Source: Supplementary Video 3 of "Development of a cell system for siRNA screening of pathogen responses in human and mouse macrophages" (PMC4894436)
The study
The authors build human and mouse macrophage lines carrying stable reporters for NF-κB and/or TNF-α, test them with TLR ligands and bacteria, and optimise siRNA delivery for screening.

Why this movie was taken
It is part of the basic description of the mouse reporter line, RAW G9, a clone of RAW264.7 macrophages. Live cells are treated with 10 ng/ml LPS, added after the first image. Green is GFP fused to the NF-κB subunit RelA (p65), driven by the mouse rela promoter; its distribution between cytoplasm and nucleus is the readout. Red is mCherry with a destabilising PEST sequence (half-life about 1 h), driven by the mouse tnf promoter; its brightness reports promoter activity. Single panel, both channels merged; no nuclear dye is mentioned. Field 107 × 107 µm, one image every 8 min, played at 8 frames/s; 172 frames, so about 23 h if each frame is one time point. No clock or scale bar is visible in the first and last frames.

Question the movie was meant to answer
How do the location of GFP-RelA and the level of mCherry behave over time in individual cells after LPS?

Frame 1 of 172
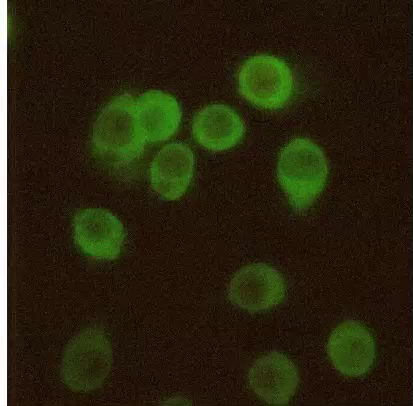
These RAW G9 macrophages are at rest, holding their NF-κB in the cytoplasm: in most of the dozen or so cells, GFP-RelA forms a bright rim around a dimmer central area, which I take to be the nucleus since no nuclear dye is mentioned. In macrophages generally, IκB proteins mask RelA's nuclear localisation signal and favour export. LPS sensed by TLR4 activates IKK, IκB is degraded, and RelA enters the nucleus to switch on genes including *tnf*. Among its targets are IκBα and A20, which pull RelA back out and damp the signal, and *rela* itself may be induced, so GFP-RelA can change in amount as well as place.

The *tnf* promoter is almost quiet: most cells carry only a trace of signal in the mCherry channel and the isolated bright cell about twice as much, probably weak basal promoter activity, though autofluorescence is possible. Because mCherry-PEST lasts only about an hour, its level should follow promoter activity with a lag for transcription, translation and maturation.

The cells are compact and mostly round, about 13 µm across, as expected of unstimulated RAW cells. Although clonal, they differ in GFP-RelA brightness, probably through expression differences, though focus may contribute; in a few, the nucleus is only weakly darker. LPS comes after this image, so this is each cell's own baseline.

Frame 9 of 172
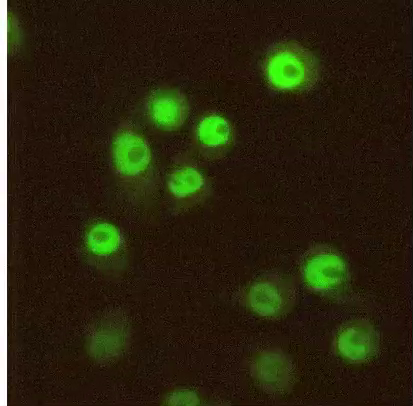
LPS has driven most of the cells' RelA into the nucleus. GFP-RelA stays largely cytoplasmic until about 24 min, evens out across most cells by 32 min, and is concentrated in most nuclei by 40 min. After a lag, probably spent on LPS mixing, TLR4 signalling and IKK activation, import is quick and nearly synchronous, as expected if IκB loss frees a preformed pool; IκB itself is not seen. The nuclei fill where the dim centres were, supporting my reading of those as nuclei. The dark spots inside them are probably nucleoli, which exclude RelA.

The nuclei outshine the earlier cytoplasm while the cytoplasm drains, so concentration into a smaller volume may explain the gain without new RelA. The faintest cells show a less distinct shift, perhaps partly from focus.

At 64 min RelA remains nuclear, with no clear return to the cytoplasm. mCherry has not risen above its faint starting level, so any induced *tnf* promoter activity has yet to yield detectable mature reporter.

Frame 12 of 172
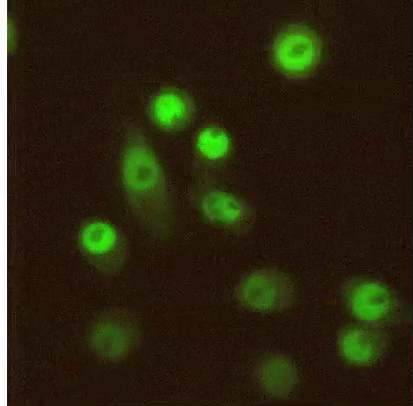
The cells are starting to diverge: some appear to be letting RelA back out of the nucleus while others still hold it there. By 88 min, nuclear GFP-RelA has dimmed and the surrounding cytoplasm has become more visible in the elongating cell of the upper cluster, the isolated bright cell, and one of the fainter cells. The change builds over successive images, so it probably marks the beginning of IκBα-driven export, with newly made IκBα capturing RelA, although IκBα is not seen. Flattening or focus could also dim a nucleus, particularly in the elongating cell. The two round cells beside it remain strongly nuclear, so entry was nearly synchronous but exit is less so, perhaps because cells differ in IκBα resynthesis or persisting IKK activity.

Several cells have also moved, and one has stretched into a spindle, consistent with LPS-induced spreading, though RAW cells also move unprompted. mCherry stays at its faint starting level, so induced *tnf* promoter output remains undetected.

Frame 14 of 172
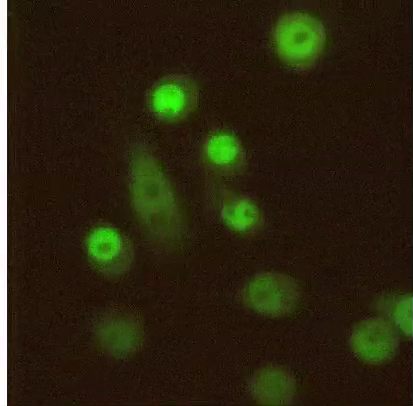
The RelA return I noted earlier is now clear in some cells, which strengthens the reading of negative feedback. By 104 min the elongated macrophage has lost most of its nuclear excess: GFP-RelA fell stepwise over 16 min until nucleus and cytoplasm are nearly equal. Its nucleolus is still faintly visible, so a complete loss of focus is unlikely, but the cytoplasm gains little brightness, so spreading and thinning probably add to the dimming. The isolated bright cell and the lower cell of the pair also show a weaker contrast between nucleus and cytoplasm. Resynthesised IκBα is the likely exporter; in other work it is replaced within about an hour of its breakdown [PMC8286839].

The round cells of the cluster still hold RelA mainly in the nucleus, though one now shows a little more cytoplasmic signal, perhaps an early leak outward. The cells therefore share a direction but not a schedule.

The faint mCherry in the cluster cells is no stronger than before LPS, so I would not yet call induced *tnf* promoter output.

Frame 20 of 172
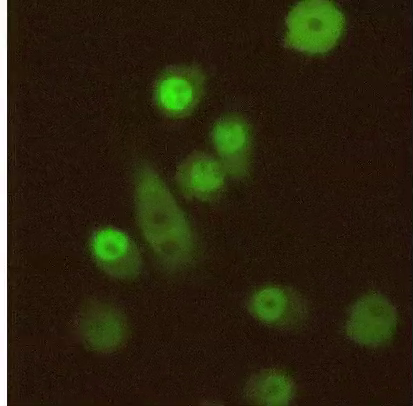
The macrophages are now split between cells that have reset RelA and cells that have not. By 152 min the isolated bright cell has evened out, with only the nucleolus standing darker, and the remaining cell of the pair is nearly uniform too (its partner left the field). Two migrating cluster cells, strongly nuclear at 104 min, lose nuclear GFP-RelA steadily while their cytoplasm brightens. This gain favours true export, probably by resynthesised IκBα, over simple dimming, although they also spread as they come together.

Two round cells still hold RelA nuclear, so continuing IKK activity or weaker feedback may be delaying them.

The fainter cell below the cluster moves the other way: from about 128 min its nucleus sharpens and brightens against its cytoplasm, as does the cell at the lower edge. This could be a second RelA entry, but rounding or refocusing could mimic it. It also makes my earlier inference of export in faint cells less secure.

mCherry is beginning a slight rise in a few cluster cells, most in one of the migrating pair, so the first *tnf* reporter is probably maturing while RelA is still nuclear-enriched there.

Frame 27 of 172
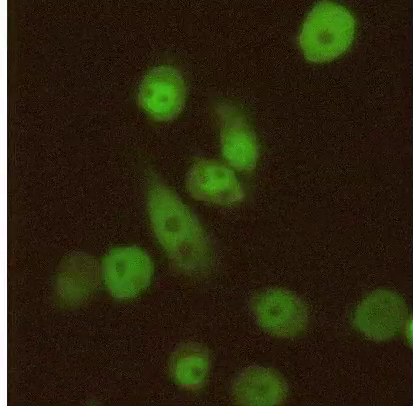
One of the late-holding macrophages has now released its RelA. The round cell beside the spindle stays strongly nuclear until about 176 min, then nearly evens out by 208 min. Its nucleus dims as its cytoplasm brightens, which fits rapid export, probably by IκBα, though the cell also rounds up. The other holdout, at the top of the cluster, shifts more gradually and keeps a nuclear excess.

The two migrating cluster cells also remain nuclear-enriched, so the steady loss I described has slowed to a partial reset, perhaps a balance between continuing import and export. The fainter cell below the cluster and the lower-edge cell have lost much of their nuclear contrast, so their apparent re-entry was brief or reflected shape or focus. A cell newly arrived from below is still nuclear.

The spindle cell's GFP-RelA has brightened moderately; *rela* induction could contribute, as could thickening or focus. *tnf* reporter is now rising in the top holdout, both migrating cells and the faint cell beside the round one, though bright GFP hides most of it. The rise begins while three of these four still hold extra RelA in the nucleus, so promoter output overlaps RelA's nuclear phase. The round cell stays near baseline.

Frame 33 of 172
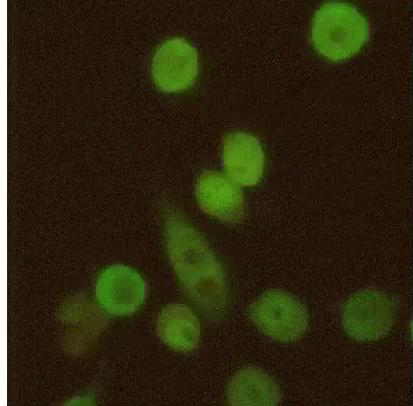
The remaining late responders are now ending their nuclear RelA phase. The holdout at the top of the cluster loses its nuclear excess steadily from 208 min and is uniform by about 248 min, and the two migrating cells follow, the upper one nearly even by 256 min. Their partial reset was therefore a slower exit rather than a lasting plateau, although both also round up, which could blur the contrast. The round cell beside the spindle goes further: from about 232 min its nucleus becomes darker than its cytoplasmic rim, as at rest. Retention by resynthesised IκBα probably now outweighs import there.

*tnf* promoter output is now clear. mCherry climbs fastest in the two migrating cells and the top holdout, the last cells to release RelA, and more slowly in the faint cell beside the round one. The faint cell looks the most tinted only because its GFP is low. The round cell, also a late holder, gains hardly any, so long RelA residence does not by itself set reporter output. The rise began before RelA left and continues as it leaves, as expected from earlier transcription delayed by translation and maturation.

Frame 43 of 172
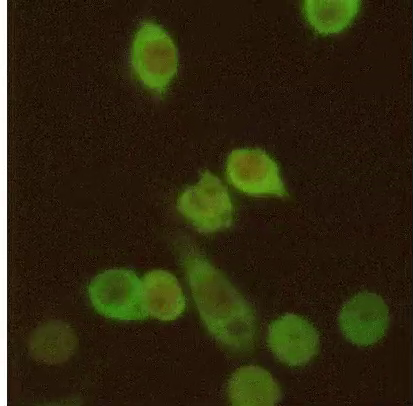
The macrophages are completing the first NF-κB cycle while *tnf* promoter output accumulates. In the lone upper cell and the upper cell of the central pair, nuclei go from nearly even with the cytoplasm to clearly depleted of GFP-RelA between about 280 and 336 min, probably because resynthesised IκBα now keeps RelA outside.

mCherry is now strong in both, and in the small cell that has moved against the round one. The round cell's own reporter has about doubled from its starting level but is still less than half that of the lone cell. So loss of nuclear GFP unmasks mCherry but does not create it. Unless it was tagged, mCherry is probably small enough to diffuse into nuclei, so its location says nothing about where transcription occurs. With a half-life of about an hour, its rise needs continuing synthesis or maturation, perhaps from lasting *tnf*-driven mRNA. The round cell's weak output, despite earlier RelA entry, suggests entry alone does not set reporter level.

The lower cell of the pair ruffles, and both brighter cells extend points by 336 min, consistent with activation.

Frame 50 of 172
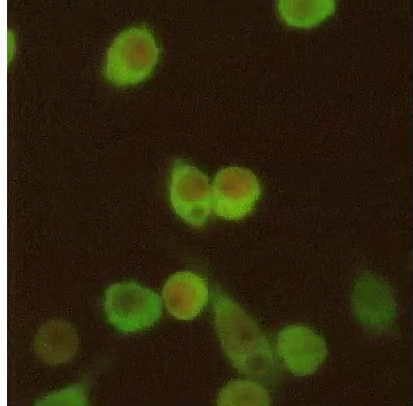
The macrophages are keeping RelA out of the nucleus while the *tnf* reporter builds up, so promoter output and RelA location are now out of step. Between 336 and 392 min mCherry strengthens in the lone upper cell, the central pair and, most clearly, the small cell that separates from the round one. With a half-life of about an hour, this gain means that new mCherry is still maturing faster than it is degraded, probably from transcripts made during or since RelA's nuclear phase. Bright cytoplasmic GFP masks mCherry, so the nuclei exaggerate its local concentration; measured alone, it fills the whole cell fairly evenly.

The lower cell of the pair, which was ruffled and nearly even, now also shows a clearly RelA-depleted nucleus. No cell shows a convincing second entry, probably because IκBα still holds RelA back. The round cell remains reporter-poor, and the two round cells below stay nearly uniform in RelA although they too gain mCherry, so the response still differs between cells.

A dark, RelA-free compartment persists near one end of the lower pair cell from about 376 min, possibly a macropinosome or vacuole, as macrophages commonly form.

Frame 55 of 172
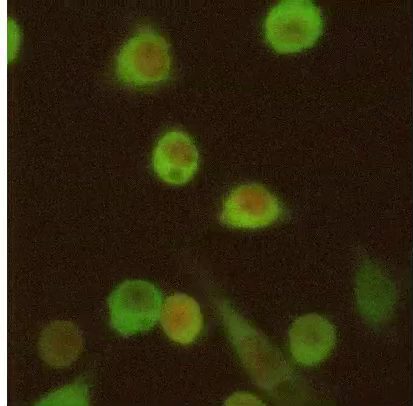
The macrophages remain in the post-export state, with *tnf* reporter present but RelA mostly outside the nucleus. From 392 to 432 min the separating pair and the lone upper cell keep RelA-depleted, mCherry-tinted nuclei with little clear further gain. For a protein with a half-life of about an hour, that suggests synthesis and maturation now roughly balance loss. The round cell on the far side of the spindle, uniform before, begins to show a dimmer nucleus, so it is probably completing export late.

The small mCherry-rich cell differs: its reporter is still rising, by roughly a fifth, and its nuclear edge becomes less distinct. Accumulating mCherry and rounding can explain the blur without a RelA return. Its neighbour makes far less reporter despite touching it, so contact does not equalise their output.

The pair separates within about 8 min, and one cell briefly trails a tail at 424 min, retracted by 432 min, as in crawling. The other keeps its RelA-free compartment, which favours a lasting vacuole over a brief macropinosome.

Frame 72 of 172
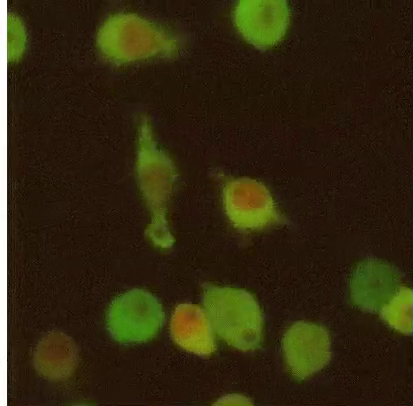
The macrophages are still making *tnf* reporter nine hours into LPS, and they differ more in how much. Between 432 and 568 min mCherry strengthens again in the small reporter-rich cell and, by about a fifth, in the lone upper cell, whose nucleus stays RelA-depleted; the brighter cell of the former pair holds its high level. New reporter therefore still matches or outpaces its roughly one-hour decay. Lasting mRNA or low-level nuclear RelA too weak to see could sustain it. The round neighbour stays on a low plateau, about three times its starting level but less than half the lone cell's.

That round cell and the bright one near the upper edge lose nuclear contrast after about 496 min, leaving only a small dark spot, probably the nucleolus. Because that spot stays sharp, the nucleus is in focus and a slow, partial RelA return is likely, though shape may contribute. The upper-edge cell is also reporter-positive beneath its bright GFP.

The pair touch by extensions around 496 min and part by 520 min. One stretches into a spindle, its thinning diluting both signals, and ends in a ruffle-like tip. The faint spindle below contracts into a broad cell.

The pair cell's "vacuole" is gone by 456 min, so it lasted less long than I thought.

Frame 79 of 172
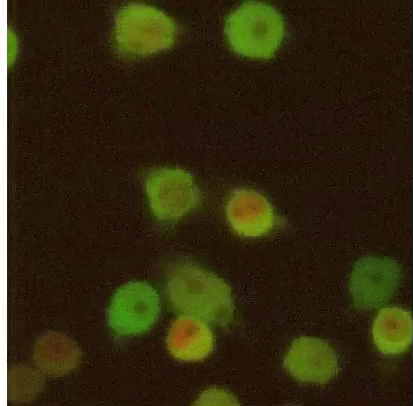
The lone upper macrophage is probably letting some RelA back into its nucleus. Its RelA-poor nucleus is distinct until about 584 min, then blends into the cytoplasm by 608-624 min. Weakening feedback under continued LPS could allow this partial return. Falling reporter cannot explain the blending, because the cell's mCherry is still rising; nuclear GFP is masking it. Cytoplasm overlying the nucleus as the cell draws in its tail remains an alternative, and RelA never exceeds its cytoplasmic level.

The other strong reporter cells show no such return. The small reporter-rich cell, the former pair's brighter member and a cell arriving at the side keep RelA-depleted nuclei and clear mCherry, so synthesis still offsets its rapid loss. The round neighbour stays reporter-poor.

The spindle cell retracts both ends into a compact body within about 50 min, probably through actomyosin contraction. Its nuclear contrast softens mainly as it rounds, so I would not call that RelA entry. The broad cell keeps a RelA-poor peripheral compartment throughout. mCherry is not excluded from it, which argues against a plain fluid-filled vacuole and leaves an acidic organelle or a small RelA-poor nuclear fragment possible.

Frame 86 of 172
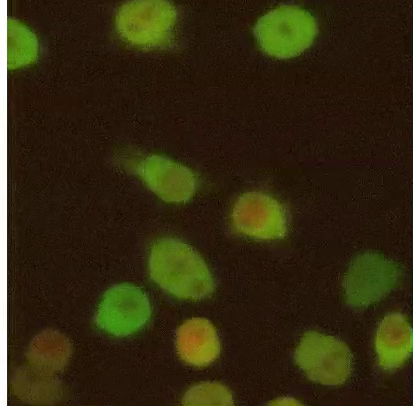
The macrophages keep their late, uneven state from 624 to 680 min: *tnf* reporter sits at its plateau, and RelA location still differs between cells. The small reporter-rich cell and the lone upper cell hold their mCherry for about another half-life, so reporter production must be continuing; the former pair's brighter cell starts to edge down.

The former spindle cell probes with short-lived extensions until about 672 min, then gathers into a teardrop trailing one thin tail, probably by actomyosin contraction. Its RelA-poor nucleus is sharp again as it compacts, which supports my view that the earlier softening did not mean RelA entry.

The lone upper cell stays nearly even, and small dark spots, probably nucleoli, stand out inside its nucleus. The nucleus is therefore in focus, which makes a modest RelA return more likely than overlying cytoplasm, though still unproven. The reporter-rich cell's nuclear edge also blurs by 680 min, but it is rounding up, so I would not call import.

The broad cell withdraws its thin margins and parts from that neighbour, keeping its RelA-poor compartment.

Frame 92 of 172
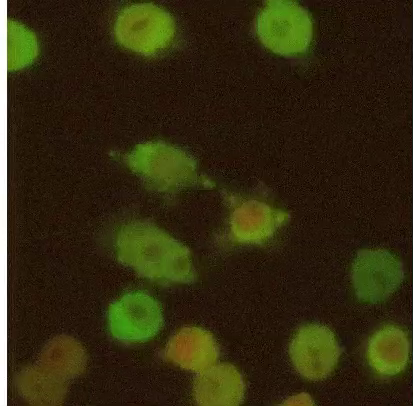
The round, reporter-poor macrophage is probably completing a second, modest clearance of RelA from its nucleus. Its nucleus is nearly even with the cytoplasm around 620-670 min, dims from about 690-704 min, and by 720-728 min is a distinct RelA-poor disc with the nucleolus darker still, beside a bright cytoplasm. The nucleolus was sharp before and after, so focus alone does not explain the change. This makes the partial return I suspected after 496 min more plausible, with IκBα perhaps regaining the upper hand, although the cell also changes shape around 712 min. Its mCherry stays flat at a low level, so such small shifts in RelA do not visibly drive its *tnf* reporter.

The small reporter-rich cell's nuclear edge sharpens again, so its earlier blur was probably rounding; it then touches a cell arriving from below. mCherry begins to slip in this cell and in the former pair's brighter cell, while the lone upper cell falls only slightly. Synthesis continues but is dropping below what is needed to hold the peak.

The teardrop cell repeatedly reshapes its thin extensions within single 8-min intervals, as in active actin-driven probing, without RelA entry.

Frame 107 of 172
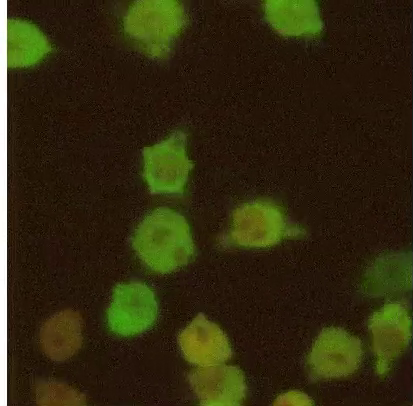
The macrophages' *tnf* reporter output is now waning. mCherry falls between 728 and 848 min by about a quarter in the lone upper cell and by roughly a tenth in the small reporter-rich cell and the former pair's brighter cell. The fall spans about two reporter half-lives without mCherry vanishing, so production has dropped below decay rather than stopped, perhaps through promoter shut-off or *tnf* mRNA decay. In other macrophages with a *tnf*-promoter mCherry, the signal likewise peaked and then declined during continuous LPS [PMC5431130]. GFP masking is not the cause, since mCherry itself drops. The small cell's nucleus also becomes nearly even with its cytoplasm while its nucleolus stays sharp, so partial RelA return is likely there, whereas the former pair cell keeps a RelA-poor nucleus with visible nucleoli.

The round, reporter-poor cell evens out again with its nucleolus in focus, so its second clearance was short-lived. Small, unsynchronised RelA swings fit this better than focus alone.

The broad cell rounds up, briefly touches that cell around 784-808 min and brightens as it compacts, so thickening may explain its GFP gain. Its peripheral compartment persists. The former teardrop cell keeps replacing its extensions while its nucleus stays RelA-poor.

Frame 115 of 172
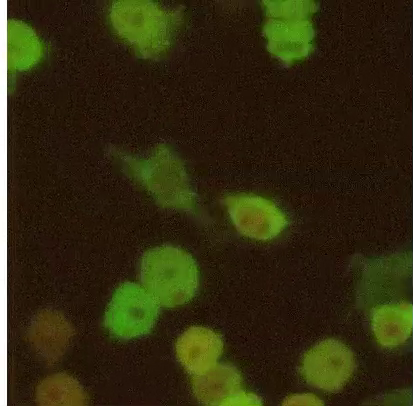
The macrophages keep making some *tnf* reporter without a general RelA re-entry, and one of them divides. At the upper edge the bright macrophage has rounded up; from about 864 min a dark band, probably its chromosome plate, crosses a cell otherwise evenly filled with GFP-RelA, and by 912 min it is furrowed into two stacked bodies. RelA mixes through the whole cell because the nuclear envelope opens in mitosis, so this is not LPS-driven entry.

Between 848 and 912 min, about one reporter half-life, the former pair's brighter cell holds a clear mCherry-tinted, RelA-poor nucleus. Its decline has slowed, and production must continue there. The small reporter-rich cell and the lone upper cell lose a little, and the small cell stays nearly even apart from a probable nucleolus. One low-GFP, mCherry-positive cell at the lower side fades, but it also blurs, so focus may contribute.

The round, reporter-poor cell stays nearly even and meets the broad cell again by about 904 min. Neither shifts RelA on contact.

The former teardrop cell compacts by 888 min, then stretches into a thin spindle by 912 min. GFP dims throughout it, fitting thinning rather than RelA loss. The right-edge cell retracts its tail within 8 min around 888 min and rounds up, its nucleus still RelA-poor.

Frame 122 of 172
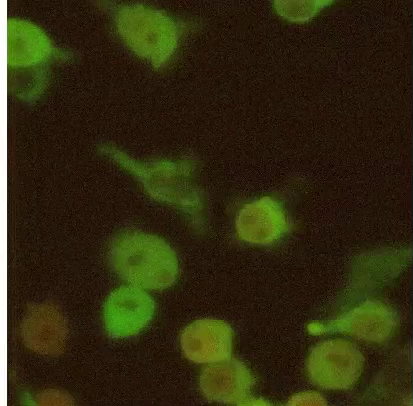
The upper-edge macrophage has completed its division. The two bodies are joined by a narrow bridge at 920 min and separate by 928 min into cells of similar size and GFP brightness, smaller than most neighbours. Both already show RelA-poor nuclei by 928-936 min, so the daughters re-establish RelA exclusion as soon as their nuclei re-form, despite continued LPS.

Elsewhere *tnf* reporter keeps sinking slowly, by roughly a tenth to a fifth in the lone upper cell and the former pair's brighter cell, though it remains clear. The former pair's brighter cell ruffles or blebs around 928 min and rounds up, yet keeps its mCherry-tinted, RelA-poor nucleus. The spindle cell's extension appears to reach it at 952 min, then the spindle compacts within 8 min and spreads again; neither shows RelA entry. The right-edge cell crawls inward and forms a thin process with a swollen tip.

The broad cell's RelA-poor compartment now carries slightly more mCherry than its surroundings, about a tenth to a fifth. It could be a phagosome or lysosome rather than an empty vacuole, since acid quenches GFP more than mCherry.

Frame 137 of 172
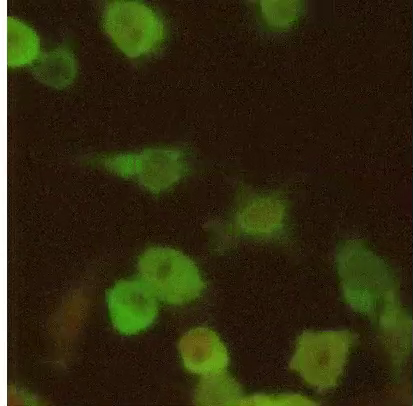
The macrophages are diverging again in *tnf* reporter output, with no general RelA re-entry. Between 968 and 1088 min, about two mCherry half-lives, the small reporter-rich cell keeps most of its mCherry. Its RelA-poor nucleus, nearly even at first, becomes a distinct disc beside bright cytoplasm by about 1050-1088 min. Production must therefore continue there while RelA is mostly outside the nucleus, probably from lasting mRNA or weak nuclear RelA. The nucleolus was already sharp while the nucleus was even, so renewed export after a partial return is more likely than a change of focus.

The former pair's brighter cell goes the other way. From 992 min it flattens and sends out several processes, and its mCherry falls by about half. Thinning dims both proteins, but mCherry drops clearly more than GFP, so its reporter output is truly falling. The low-GFP cell also fades as it elongates, with both signals dimming together, so thinning may explain its loss.

The round and broad cells press together without RelA movement, and the broad cell's compartment is no longer distinct after about 1048 min. The process with the swollen tip retracts by 992 min.

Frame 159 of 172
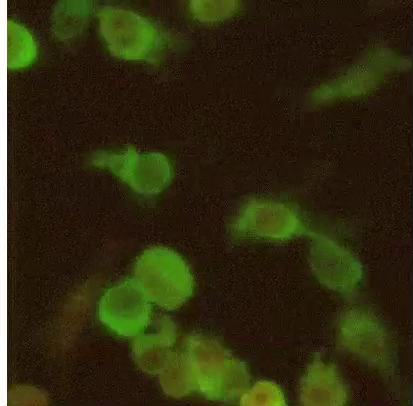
The macrophages still make *tnf* reporter about 21 h into LPS while RelA stays mainly outside the nucleus. The former pair's brighter cell remains thin and blurred until about 1144 min, then compacts and by 1176 min has a sharp, RelA-poor nucleus that it keeps. Its GFP recovers almost fully on compacting but its mCherry hardly does, so thinning explained the blurring while the reporter loss was real. The small reporter-rich cell holds its level throughout, about three more half-lives, so production must continue there; by 1264 min neighbours overlap it.

Beneath it, a single low-reporter cell, evenly filled with GFP-RelA, gives way between about 1120 and 1144 min to two smaller cells with round, RelA-poor nuclei and similar faint mCherry. This is probably another division, though the crowding could hide an arrival. One reaches the two pressed cells by 1264 min with a curved margin around a dark space, perhaps a ruffle or a vacuole.

The lower pressed cell shows a RelA-poor nucleus from about 1100-1140 min, distinct to the end of the interval, probably another modest clearance. Its broad partner rounds up and its nucleolus fades around 1150-1200 min but is back by 1248 min, so a coming division is unlikely.

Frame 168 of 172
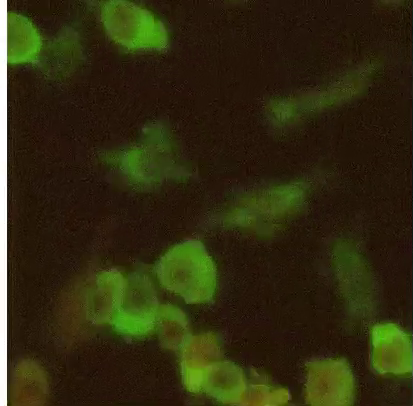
The macrophages hold their late state to about 22 h: RelA stays mainly outside the nucleus while some cells still make *tnf* reporter. In the cluster, what is probably the small reporter-rich cell shows a sharp, mCherry-tinted nucleus beside bright cytoplasm by 1280-1296 min, so any weakening around 1264 min was mostly overlap. The lower pressed cell keeps its RelA-poor nucleus throughout, making a passing focus effect less likely.

Its large partner detaches by 1288 min and becomes angular by 1336 min without dividing.

The curved margin around the dark space is gone by 1280 min, favouring a ruffle or fold. One cluster cell stretches upward around 1312 min, and probably the same cell is beyond the lower pressed cell by 1328 min, having slid over or under it.

The former pair's brighter cell flattens again within 16 min and its nuclear outline blurs. GFP dims with the thinning, but mCherry falls further, so its *tnf* promoter output is probably close to shutting down rather than merely hidden; there is no sign of RelA entry.

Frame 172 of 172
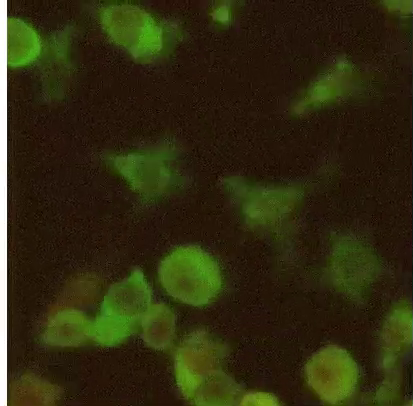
The macrophages end the movie, about 23 h into LPS, with RelA mostly outside the nucleus and *tnf* reporter persisting at reduced levels in some cells. The round cell at the lower right and the small cell beside the lower pressed cell still have mCherry-tinted, RelA-poor nuclei; low-level nuclear RelA, lasting mRNA or other factors acting on the promoter could sustain this.

A thin cell above the cluster compacts by 1352 min, revealing a sharp RelA-poor nucleus, then spreads and blurs again within 8-16 min. This supports thinning, not RelA entry, as the cause of such blurring. The large partner rounds up smoothly but keeps its nucleolus, so I see no division. The lower pressed cell still excludes RelA.

Overall, a nearly synchronous RelA entry gave way to staggered export. *tnf* reporter began to rise before the last cells had released RelA, peaked at about 10-11 h and then sank slowly, to less than half its peak on average. No synchronous second entry followed, only small partial returns at different times, consistent with the damped RelA response described in RAW264.7 cells [PMC5431130] and with lasting negative feedback, probably IκBα and A20, though neither was seen.

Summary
RAW G9 macrophages hold GFP-RelA in the cytoplasm at rest, where IκB is known to retain it. After LPS, TLR4 signalling probably destroyed IκB, and RelA entered most nuclei between about 24 and 40 min, nearly synchronously. Exit was staggered: some cells began by 88 min, while late holders released RelA at about 208-256 min. By 280-336 min several nuclei were RelA-poor again, as expected if newly made IκBα recaptures RelA, though IκBα was not imaged. The *tnf* reporter started from a faint baseline, began to rise at about 150-200 min while RelA was still nuclear in some of the same cells, averaged five to six times its starting level at its peak at about 10-11 h, then fell slowly to less than half the peak by 23 h. With a half-life of about 1 h, so slow a fall needs continuing but dwindling synthesis. No synchronous second RelA entry followed; a few cells showed small, partial returns at different times. One cell clearly divided at 912-928 min and excluded RelA from both daughter nuclei at once; another probably divided near 1130 min. Thinning of crawling cells often mimicked changes in signal.

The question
The movie answers it well for the first cycle. RelA is cytoplasmic in frame 1, nuclear by about frame 6, still nuclear in some cells but even in others at frame 27, and excluded from several nuclei by frame 43. mCherry is masked by GFP in the merged image, but the mCherry channel of the same field (Supplementary Video 2) shows it rising from about frames 20-27, overlapping the end of RelA's nuclear phase, strong but uneven at frame 72, weaker at frame 115 and low at frame 172. Later partial RelA returns (round cell at about 620-670 and 830-1000 min, lone upper cell from about 610 min, small cell at about 850-1000 min) are likely because nucleoli stay in focus, but their size is approximate without a nuclear dye. Few cells stay trackable throughout, and there is no untreated control, so bleaching may add to the late mCherry decline.

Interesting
First, one round cell imported RelA strongly and held it late, yet its mCherry only reached a plateau about three times its start, less than half of the lone upper cell's (frame 72). Entry may not suffice: in other macrophages lacking TRIF, RelA moves normally but the *tnf* promoter reporter barely rises [PMC5431130]. The reporter could also be partly silenced here. I am confident of the difference, not its cause. Single-molecule RNA FISH for endogenous *tnf* and mCherry after imaging would separate these.

Second, mCherry persisted for over 15 h while nuclear RelA stayed low, falling far more slowly than a 1 h half-life allows. Lasting mRNA, weak nuclear RelA or other factors could sustain it. I am fairly sure of continuing production. Adding actinomycin D or a TLR4 inhibitor late, and measuring mCherry decay in the same cells, would test this.

Third, the broad cell kept a RelA-poor peripheral compartment for hours (frame 72) from which mCherry was not excluded, and where it was later 10-20% higher than around it (frame 115). That argues against a plain vacuole; it could be a phagosome or lysosome where acid quenches GFP, or a small nuclear fragment. I am confident it is real, but unsure of its identity. LysoTracker and a DNA dye could identify it.

